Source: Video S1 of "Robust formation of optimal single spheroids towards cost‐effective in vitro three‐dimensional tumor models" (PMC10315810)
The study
The authors test a low-cost protocol meant to produce one spheroid per well from cancer cell lines. Wells of a round-bottom, hydrophobic 96-well suspension plate are rinsed with an anti-adherence solution, seeded with 400 cells in 100 µL of full medium, centrifuged at 2710 g for 10 min and incubated at 37 °C, with medium replaced every other day.

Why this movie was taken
It is an example of live monitoring after seeding. The cells are human glioblastoma U87 MG, apparently untreated (the caption does not state the condition). Single panel, greyscale transmitted light (phase/brightfield), no fluorescent marker visible, Incucyte system inside the incubator, 4× objective. The paper describes the video as covering 7 days and its imaging as hourly, but no clock is printed and the 128 frames do not match hourly images over 7 days, so the frame interval is uncertain. Printed scale bar 1.00 mm.

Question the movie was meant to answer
How do the size, shape and compactness of the seeded cell group change over days in culture, if at all?

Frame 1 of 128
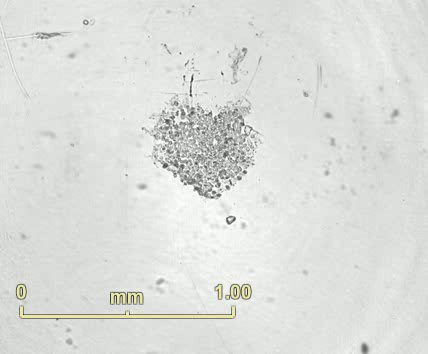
These are U87 MG glioblastoma cells, which on ordinary plastic would grip the surface through integrins, spread and migrate. Here the rinsed, hydrophobic round bottom should deny them that anchorage, and centrifugation brings them together at the lowest point, so their main available partners are each other. In other spheroid cultures, suspended cells first join through integrins and the matrix they carry or secrete, such as fibronectin. Cadherins, mainly N-cadherin in glioma cells, then strengthen the contacts, and actomyosin tension pulls the group into a rounded mass. Proliferation can later enlarge it. The experiment asks whether 400 cells held this way become one compact body and whether it then grows.

At this point the cells are gathered but hardly integrated. Individual rounded cells remain distinguishable, with bright gaps between them, and the group is about 0.5 mm across. That footprint is more than 400 cells of roughly 15 µm would need in a single layer, so the group is probably a loose, thin sheet, one or two cells deep. Its notched, angular outline with ragged edges suggests that the spin and the well floor set its shape, and that collective surface tension has not yet rounded it. A few strands and scattered particles lie outside, probably debris or scratches in the plastic.

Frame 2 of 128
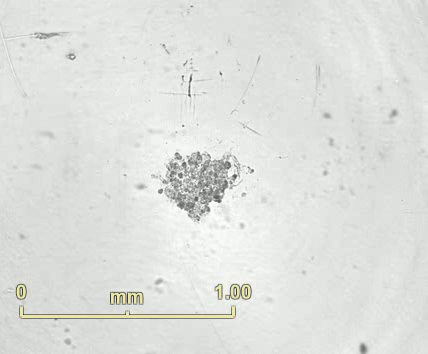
The cells are pulling together into a cohesive aggregate. In one interval the group shrinks from about 0.5 to 0.35 mm across, roughly halving its footprint, while most bright gaps close and cells merge into small, darker clumps. Some cells may have been lost, but the denser look suggests that the thin sheet is becoming thicker as cells climb onto and between one another. New adhesions, probably integrin-matrix bridges with early cadherin contacts, would let actomyosin tension draw neighbours in. Division cannot explain a shrinking group.

The aggregate has also moved almost 0.2 mm relative to the fixed scratches, keeping its broad, tapering form, so the cells hold to each other more than to the plastic. It probably slid towards the well's lowest point, which could also have helped pack it passively. Its lumpy outline and a few loosely attached peripheral cells show that rounding is incomplete.

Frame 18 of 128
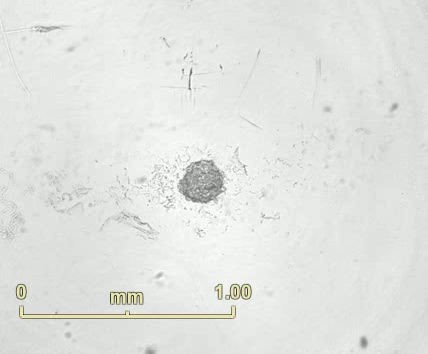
The cells have gone from a cohesive clump to a compact, nearly round aggregate. Its width drops from about 0.35 to 0.21 mm, almost all of it within the first five frames; later the group hardly changes in size while its lobes and notches merge into a smoother rim. This fits rapid gap closure followed by slower rearrangement, as adhesion and actomyosin tension probably reduce exposed surface. Because the aggregate shrinks with almost no net displacement, sliding into the well's lowest point explains little of this later packing. The blurring of individual cell outlines suggests broad cell-cell contacts, though greater thickness also hides boundaries.

A round silhouette need not mean a sphere: 400 cells of about 15 µm would pack into a ball nearer 0.12 mm wide, so this is probably still a flattened disc, unless the cells are larger or more numerous. Two mammary cell lines likewise formed discs at 24 h that became spheres by 48 h (PMC6361217). Any proliferation is masked by compaction.

Free strands become about three times as abundant during compaction, drifting in and regrouping around the aggregate. They may be matrix, fragments of cells excluded from the packing mass, or residue from the well. They move independently of the rim and show no cells migrating outward.

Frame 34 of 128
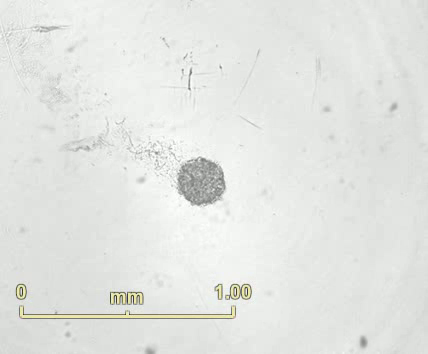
The aggregate has stopped contracting and now seems to be slowly enlarging as it finishes rounding. It widens gradually from about 0.21 to 0.23 mm, roughly a tenth, while its corners fill out and its outline becomes almost circular. Continued compaction would shrink it, so proliferation has probably begun to outweigh packing. Still, no divisions can be resolved, and slight flattening or cell swelling could also widen the silhouette, because its height is unseen.

Small rounded cells bulge from the rim midway and are less prominent by the end. They may have been drawn into the surface as adhesion and cortical tension evened it out, although individual cells cannot be followed inward and focus also changes. The more uniform texture also fits a better-integrated mass.

The aggregate stays over the same spot but turns on it: a dark patch near one flank swings about 35° anticlockwise early on, so the cells have no firm hold on the plastic. The patch then keeps its bearing to within about 20° while the strands swing roughly 40° around the aggregate. The strands are therefore mostly loose, medium-borne debris at this stage, with no sign of cells invading outward.

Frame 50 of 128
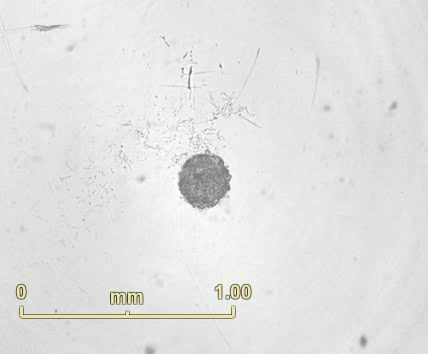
The aggregate is now growing while remaining one cohesive body. Its mean width rises from about 0.23 to 0.255 mm, enlarging the silhouette by roughly a quarter, with somewhat more of the widening in the second half of the interval. Continued enlargement without loss of the compact outline strengthens the case for proliferation over a passing relaxation. If height scales with width, volume rises about 1.4-fold. If the movie spans seven days, this interval is about 21 hours, implying a volume doubling time of roughly 40–45 hours, plausible for U87 MG cells. Flattening or swelling remains possible, since neither height nor divisions can be seen.

Rounded cells again bulge from the rim by the end. They may be dividing or loosely held surface cells, or dying cells being shed; their fate cannot be followed. Texture fluctuates too much to show further compaction.

The aggregate keeps its place but rocks in steps of up to about 30°, as an unanchored body would. The surrounding strands sweep round it through larger angles, gather close and spread again. That still fits drifting debris, with no cells seen invading outward.

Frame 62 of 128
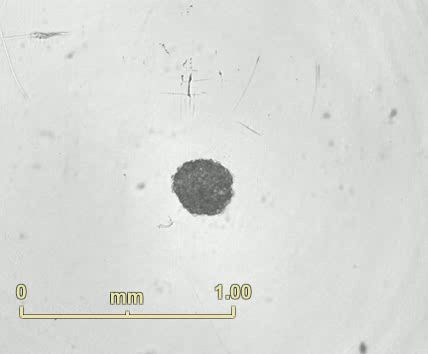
The aggregate continues to grow as a single body while turning freely in the well. Its mean width rises from about 0.255 to 0.28 mm and its silhouette enlarges by roughly a fifth. Nearly half of that widening comes in one step mid-interval, and at that same step the surface pattern can no longer be matched to the frame before. So abrupt a gain is faster than division could give, and probably includes the aggregate tipping to show a broader face. Proliferation remains the likeliest cause of the longer trend.

After that step the rim and surface pattern stay recognisable and turn together, about 110° anticlockwise over two frames and then about 120° clockwise over the next two. This rigid turning of a slightly oval body explains why its long axis switches direction; cells need not have rearranged. A bulging rim cell midway is gone by the end, its fate unseen.

The aggregate ends darker. Gradual darkening with widening would fit a thicker, more light-scattering mass, but single frames jump by more than the trend while the same face is showing, so illumination or focus contributes strongly.

Most of the strand field is lost in stages while the aggregate stays in place. Medium replacement or convection probably carried it off, strengthening the case that these were debris and not invading processes. No outgrowth replaces them, so the cells still favour each other over the plastic.

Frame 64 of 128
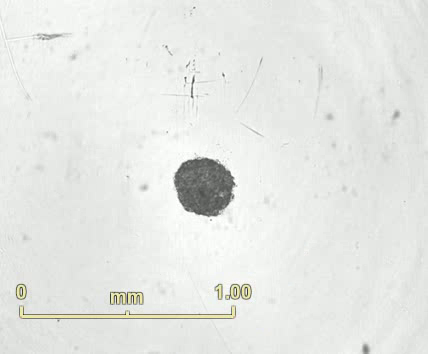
The spheroid has not measurably grown over these two frames. Its mean width stays near 0.28 mm, and it remains one cohesive body in essentially the same place. That fits growth too slow to register over so short an interval. Division may well continue inside, but it cannot be resolved.

The lower flank fills out slightly, leaving the outline a little rounder. Rim and surface pattern also turn together, a few degrees one way and then about 15° clockwise, so this small rocking of an unanchored body accounts for at least part of the new outline. Surface cells may also be rearranging under adhesion and cortical tension, but that is not needed to explain it.

Cell texture almost vanishes and then returns as focus shifts, so darkening is weak evidence for a thicker mass.

The last nearby strand jumps to the opposite rim and is then gone, which supports loose debris. Fine specks near the rim look smaller than whole cells and are probably debris, perhaps from dying surface cells. No cells spread onto the plastic.

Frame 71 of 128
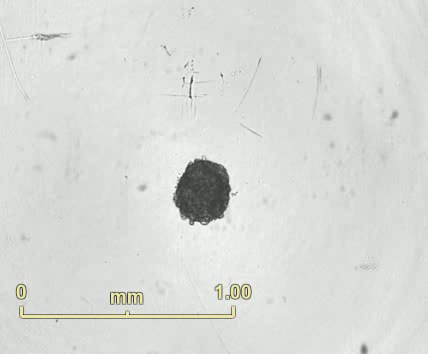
The spheroid keeps turning as one unanchored body and ends by showing a different face. It holds a mean width of about 0.28 mm and turns in steps of roughly 10–40°. At the last step its surface pattern can no longer be matched, and its long axis switches by about a right angle as it becomes more oval (roughly 0.26 by 0.30 mm). Its silhouette area does not change, so this is neither growth nor contraction. A plain in-plane turn would have kept the proportions, so the body probably rolled as well, which means it is not yet a true sphere. A flat disc tipping on edge would have lost area, so it is no longer thin either.

It darkens abruptly at that step, more than the background does, but equally large jumps occur elsewhere with no change of face. The darkening is therefore poor evidence for greater thickness. New debris appears nearby at the same moment, suggesting disturbed medium, perhaps a medium change.

Several rounded cells now protrude, mostly along the lower rim. They may be weakly attached, dividing or dying cells; some could have been hidden by the earlier orientation or defocus. The body stays whole and in place, so cell-cell adhesion still dominates, and no cells spread onto the plastic.

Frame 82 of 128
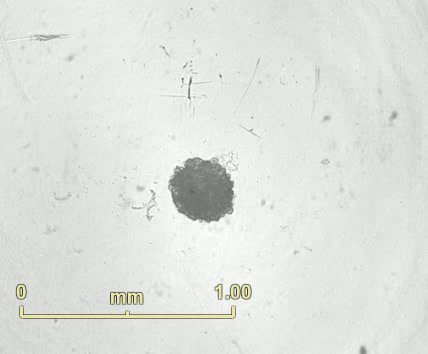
The spheroid is still turning as one unanchored body, and any growth is hard to separate from that turning. Early on its rim cells and surface pattern swing together about 100° clockwise in one step, without fragmentation. A protruding pair of cells on the flank is later carried a further 65° the same way over two steps, still attached, so the beads travel with the mass and do not crawl over it.

The body then broadens in one step to about 0.32 mm, even without its most protruding cells, as its surface pattern becomes unrecognisable and new debris arrives. It settles near 0.30 mm, nearly circular. That is wider than the earlier 0.28 mm, so proliferation probably continues, but the abrupt rise and partial fall reflect orientation and focus. A dark spot that appears near one edge just then moves about 0.07 mm inward along the same bearing, as expected if the spheroid rolls, unless the spot slid over the surface. The paling over the same frames fits a thinner face, but focus and contrast also change.

Rounded cells ring much of the rim, then look flatter as focus shifts, so their reincorporation is uncertain. They may be dividing, weakly attached or dying.

The fresh strands shift around and end partly beside the rim, probably debris from disturbed medium or shed material. No cells spread onto the plastic.

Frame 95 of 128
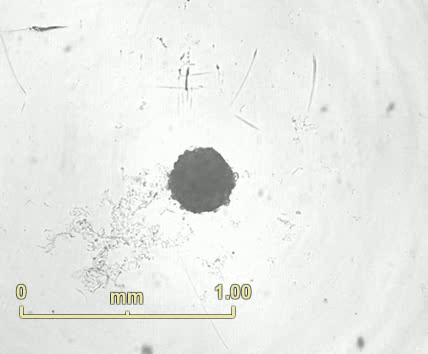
The spheroid remains one cohesive body and has grown slightly at most. Its mean width goes from about 0.30 to 0.305 mm, a volume gain below 10% if it is ball-like, and little beyond the frame-to-frame variation. Slow net proliferation fits, perhaps as division at the well-supplied surface is offset by slowed or dying inner cells. Quiescent and necrotic layers are generally expected in spheroids above about 300–500 µm (PMC11100290), so this one is only reaching that range, and its opaque interior is hidden.

Early on the dark spot is lost, then the body briefly lengthens and is nearly round again. Its surface pattern cannot be followed through these frames, so it probably rolled once more, although blurred texture could also hide the spot. Later, after several still frames, it turns about 60° clockwise in two steps. Surface cells still make the rim knobbly, with one protruding distinctly at the end.

A large field of strands and granules enters below, sweeps clockwise round the spheroid and ends beside it while the spheroid stays in place. The main turn of the spheroid falls within this sweep, so a swirl in the medium may move both. Drift of a whole field fits debris, not outgrowing cells; some may be shed cell material.

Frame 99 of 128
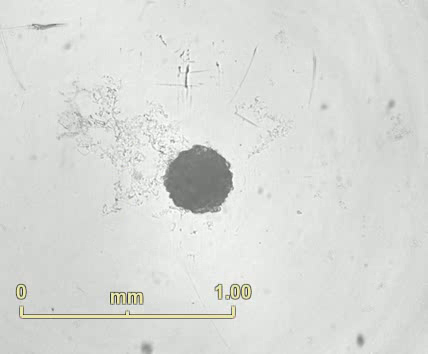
The spheroid holds its size and integrity while rocking in place with the debris around it. Its mean width stays near 0.31 mm and it remains nearly round, with a difference from the last note close to frame-to-frame variation. Any net proliferation is too slow to register here, and division balanced by cell loss would look the same.

The strand network swings clockwise from below to above along one side of the spheroid in two quick steps, largely keeping its mesh, so its pieces are entangled. The spheroid turns clockwise in the same two steps, by about 25° each against 35–40° for the mesh, and then slips back about 20° in the last step while the mesh barely moves. Such loose coupling suggests a swirl dragging both, or strands catching on rim cells and slipping, more than a rigid attachment.

The rim cell that protruded from one flank is carried downward by the first of these turns and becomes less distinct, so its apparent loss need not mean that it detached or settled back. Rounded and flattened cells elsewhere on the rim become clearer as focus changes, so they need not be newly loosened. No cells spread outward.

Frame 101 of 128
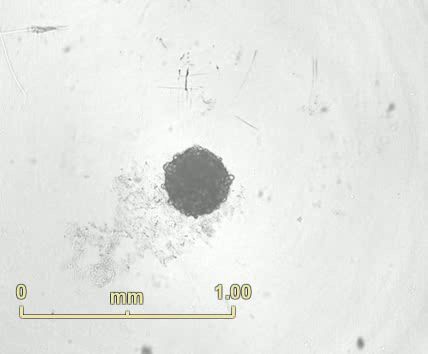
The spheroid turns anticlockwise in place, reversing its earlier swing and carrying its rim cells with it. It turns about 20° in the first step and about 45° in the second, with rim and surface pattern moving together, so it behaves as one cohesive, unanchored body. Its mean width stays near 0.315 mm. The outline goes from almost circular to very slightly elongated and angular, only about 4% longer one way than the other, which turning and focus can explain without growth.

Rounded cells now stand out around most of the rim as separate, bright-centred beads. They show that the outer layer is less tightly integrated than the silhouette suggested, and they may be dividing, weakly attached or dying. The strands blur and the scratches change contrast at the same step, so focus has probably moved up to the rim and revealed cells already there.

The strand network moves back below the spheroid through the same angle in each step. Equal turns strengthen the link between the two: either the mesh is now snagged on the rim, or one swirl in the medium carries both. No cells spread outward.

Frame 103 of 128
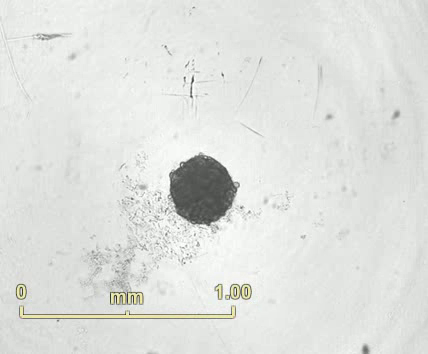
The spheroid holds its size, shape and orientation. It still measures about 0.31 by 0.33 mm without the most protruding cells, and it shifts together with the plastic scratches, so the plate or image moved and the spheroid did not travel. Any proliferation is too slow to register here.

One rounded cell on the flank stays attached at the same site throughout, which argues against another large turn. It is still held by its neighbours, but whether it is dividing, dying or weakly attached remains unknown. Other rim cells look flatter in the last step, when the spheroid darkens and the scratches sharpen. That fits a focus or exposure change better than sudden compaction or reincorporation.

The strand field around the spheroid rearranges, its far end drawing somewhat nearer, and resolves into granules and short fragments much smaller than the cells. Medium-borne debris, perhaps including shed cell material, remains likelier than outgrowth, and no cells spread onto the plastic.

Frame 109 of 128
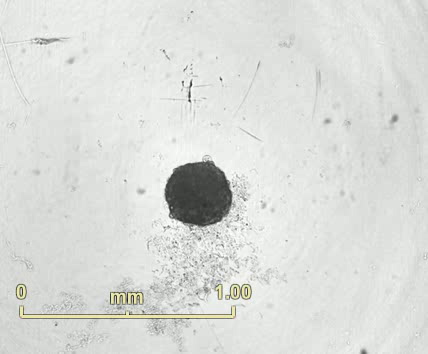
The spheroid turns in place as one unanchored body, with little sign of growth. The protruding rim cell travels about 65–70° round the edge, from the flank to the top. A second bead on the opposite side moves by a similar angle in the same sense, and the slight long axis swings from upright to sideways. This is rotation, since cells crawling over the surface would not keep step. Mean width stays near 0.31 mm, so any net proliferation is hidden by frame-to-frame variation.

Most of the turn comes in the first two steps, followed by a small reversal and a slower advance. The debris beneath turns the same way by almost the same angle at every step, including the reversal. That match is what debris snagged on rim cells would give, although a swirl in the medium or plate movement could also drive both.

The rim cell stays attached through the turn but ends paler and lumpier, perhaps swelling, dying or dividing. No cells spread outward.

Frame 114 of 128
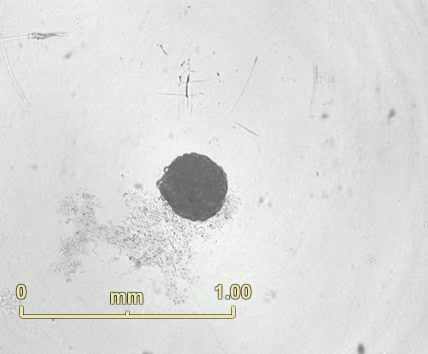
The spheroid stays whole and rocks in place, so its cells still hold each other far more strongly than the plastic. It first continues its anticlockwise turn by about 15° over three frames, with the top and lower-flank rim cells moving together. It then reverses, turning nearly 60° clockwise in two steps and bringing beaded cells from the lower flank up onto the side. The debris makes the same small advance and the same large reversal, each to within a few degrees, which again fits strands snagged on the rim or a shared swirl.

The swollen cell at the top pales to a faint outline and is gone at the first step of the reversal. The rest of the rim pattern can still be matched after that step as a plain in-plane turn, so the cell should have stayed on the visible edge; detachment or collapse is likelier than turning out of sight. Its earlier paling makes death plausible but does not prove it. The bead now on the upper flank is not the same cell, since reaching there would oppose the turn.

Mean width is about 0.31–0.32 mm, too little change to show net growth. The spheroid's paling is probably focus or exposure, because debris and scratches fade too. No cells spread outward.

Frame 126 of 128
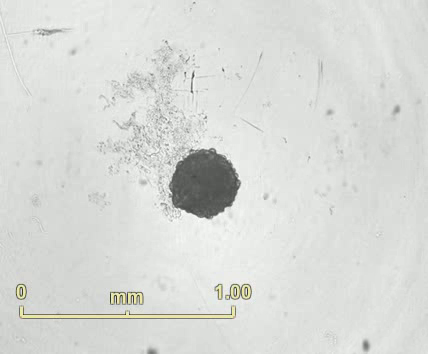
The spheroid keeps turning in place as one body, with little measurable growth. Its rim and surface pattern turn about 100° clockwise, with pauses and small reversals and one step of about 50°. The beaded corner that was on its side flank is carried to the top, and the bead that was on the upper flank passes over it. The debris mesh swings the same way by about 85–100°, matching almost every step and largely keeping its form. Such linked motion strengthens the idea that entangled debris is stuck to the rim, although a shared swirl could drive both.

Mean width stays at about 0.315 mm, so slow proliferation, or division balanced by cell loss, cannot be told from changes in profile. Over the movie, however, the lasting widening from 0.21 mm still favours net proliferation after compaction.

Rounded cells ring the rim at the end, so the surface remains less smoothly integrated than the bulk. Their sharper appearance and the spheroid's late darkening coincide with crisper debris, probably a focus or exposure change, and are not evidence of a necrotic core. No cells spread onto the plastic.

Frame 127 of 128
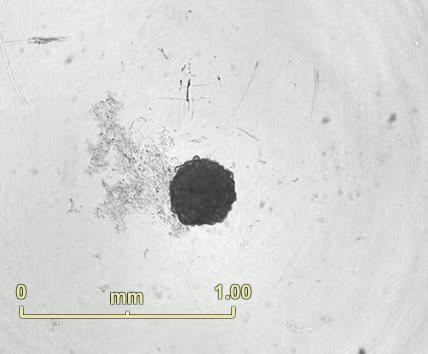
The spheroid rocks back in place as one body, reversing part of its previous clockwise turn. Its top rim cell shifts about 20–25° anticlockwise, a neighbouring bead keeps step, and the flattened lower flank rotates to the bottom. The debris mesh swings about 30° the same way with its lobes still recognisable. This close coupling fits debris snagged on the rim, though a swirl in the medium could turn both. The spheroid and scratches shift nearly together, so the field moved and the spheroid did not travel.

The top cell now bulges farther, with a pale centre, yet stays attached through the turn. It may be rounding for division, swelling or loosely held, and sharper focus could exaggerate it.

Mean width is about 0.315 mm, within recent variation, so the slight narrowing is no evidence of contraction. The darkening, with sharper scratches, probably reflects focus or exposure. No cells spread outward.

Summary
U87 MG cells denied a grip on the plastic bind one another, contract into one body, then enlarge it. The last frame repeats, so if 127 distinct images span seven days, each is about 1.3 h. At frame 1 the cells form a loose, notched group about 0.5 mm across. By frame 2 it is 0.35 mm, by frame 7 (about 8 h) 0.21 mm, and by frame 18 (about 23 h) nearly round at that size. Gaps closing without outward spreading fit adhesion (probably integrin-matrix, then cadherin) with actomyosin tension, plus some passive settling at first. In U87 MG aggregates, more fibronectin matrix gives tighter packing, and on tissue-culture plastic they spread within 8 h (PMC3184095); here they never do.

From soon after frame 20 (25 h) the silhouette widens: about 0.23 mm at frame 34 (44 h), 0.255 mm at frame 50 (65 h), 0.30 mm at frame 82 (108 h). Net proliferation is the likeliest cause, though no division was resolved. Widening then slows, and from frame 103 (136 h) width stays near 0.315 mm. Throughout, the unanchored spheroid turns and rocks over one spot, sometimes by 100° in a step, with rounded cells round its rim later on. It never fragments.

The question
Yes: the group changes in size, shape and compactness, first contracting and rounding, then enlarging. The movie answers clearly for projected size and outline. Frames 1, 2, 7 and 18 show contraction and rounding; frames 34, 50 and 82 show regrowth to about 1.5 times the minimum width; frames 82, 103 and 127 show slowing to a plateau with a knobbly rim.

It answers only partly for compactness and true growth. Early gap closure is clear, but later darkening jumps with focus or illumination even when the same face shows, and height is unseen, so neither density nor cell number can be measured. The two sharpest widenings (frames 55–56 and 76–77) coincide with a change of visible face. Timing is uncertain, and one well cannot show how reproducible this is.

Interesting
1. Growth slows. Assuming a ball, volume rises about 1.7-fold between frames 50 and 82 but only about 1.2-fold between 82 and 127, nearly all of it before frame 103. Another study found good growth of U87 spheroids from 250–500 cells and little dead-cell staining (PMC11688379), so a plateau is not a given. Inner cells may be quiescent, or cell loss may balance division; a disc thickening into a sphere would also hide growth. Slower widening: fairly sure; cause: unsure. Test with dissociated cell counts, EdU, pimonidazole and light-sheet volumes.

2. Rim cells stay rounded on a cohesive mass. One bead persists through rotation (frames 103–112), pales, and is gone at frame 113 although the rim around it still matches. Detachment or death is likelier than turning out of sight, but its fate is uncertain. Test with labelled histones, a caspase reporter and N-cadherin staining.

3. Strands multiply during compaction, are largely lost between frames 51 and 62, and return from frames 73–77. Early on they drift independently of the aggregate; from about frame 99 mesh and spheroid turn together, almost degree for degree. Entangled matrix or shed cell material snagged on the rim is plausible; medium swirl, precipitate or contamination is not excluded. The coupling is fairly sure, the composition unknown. Test with fibronectin and DNA stains, microbial culture and cell-free wells.

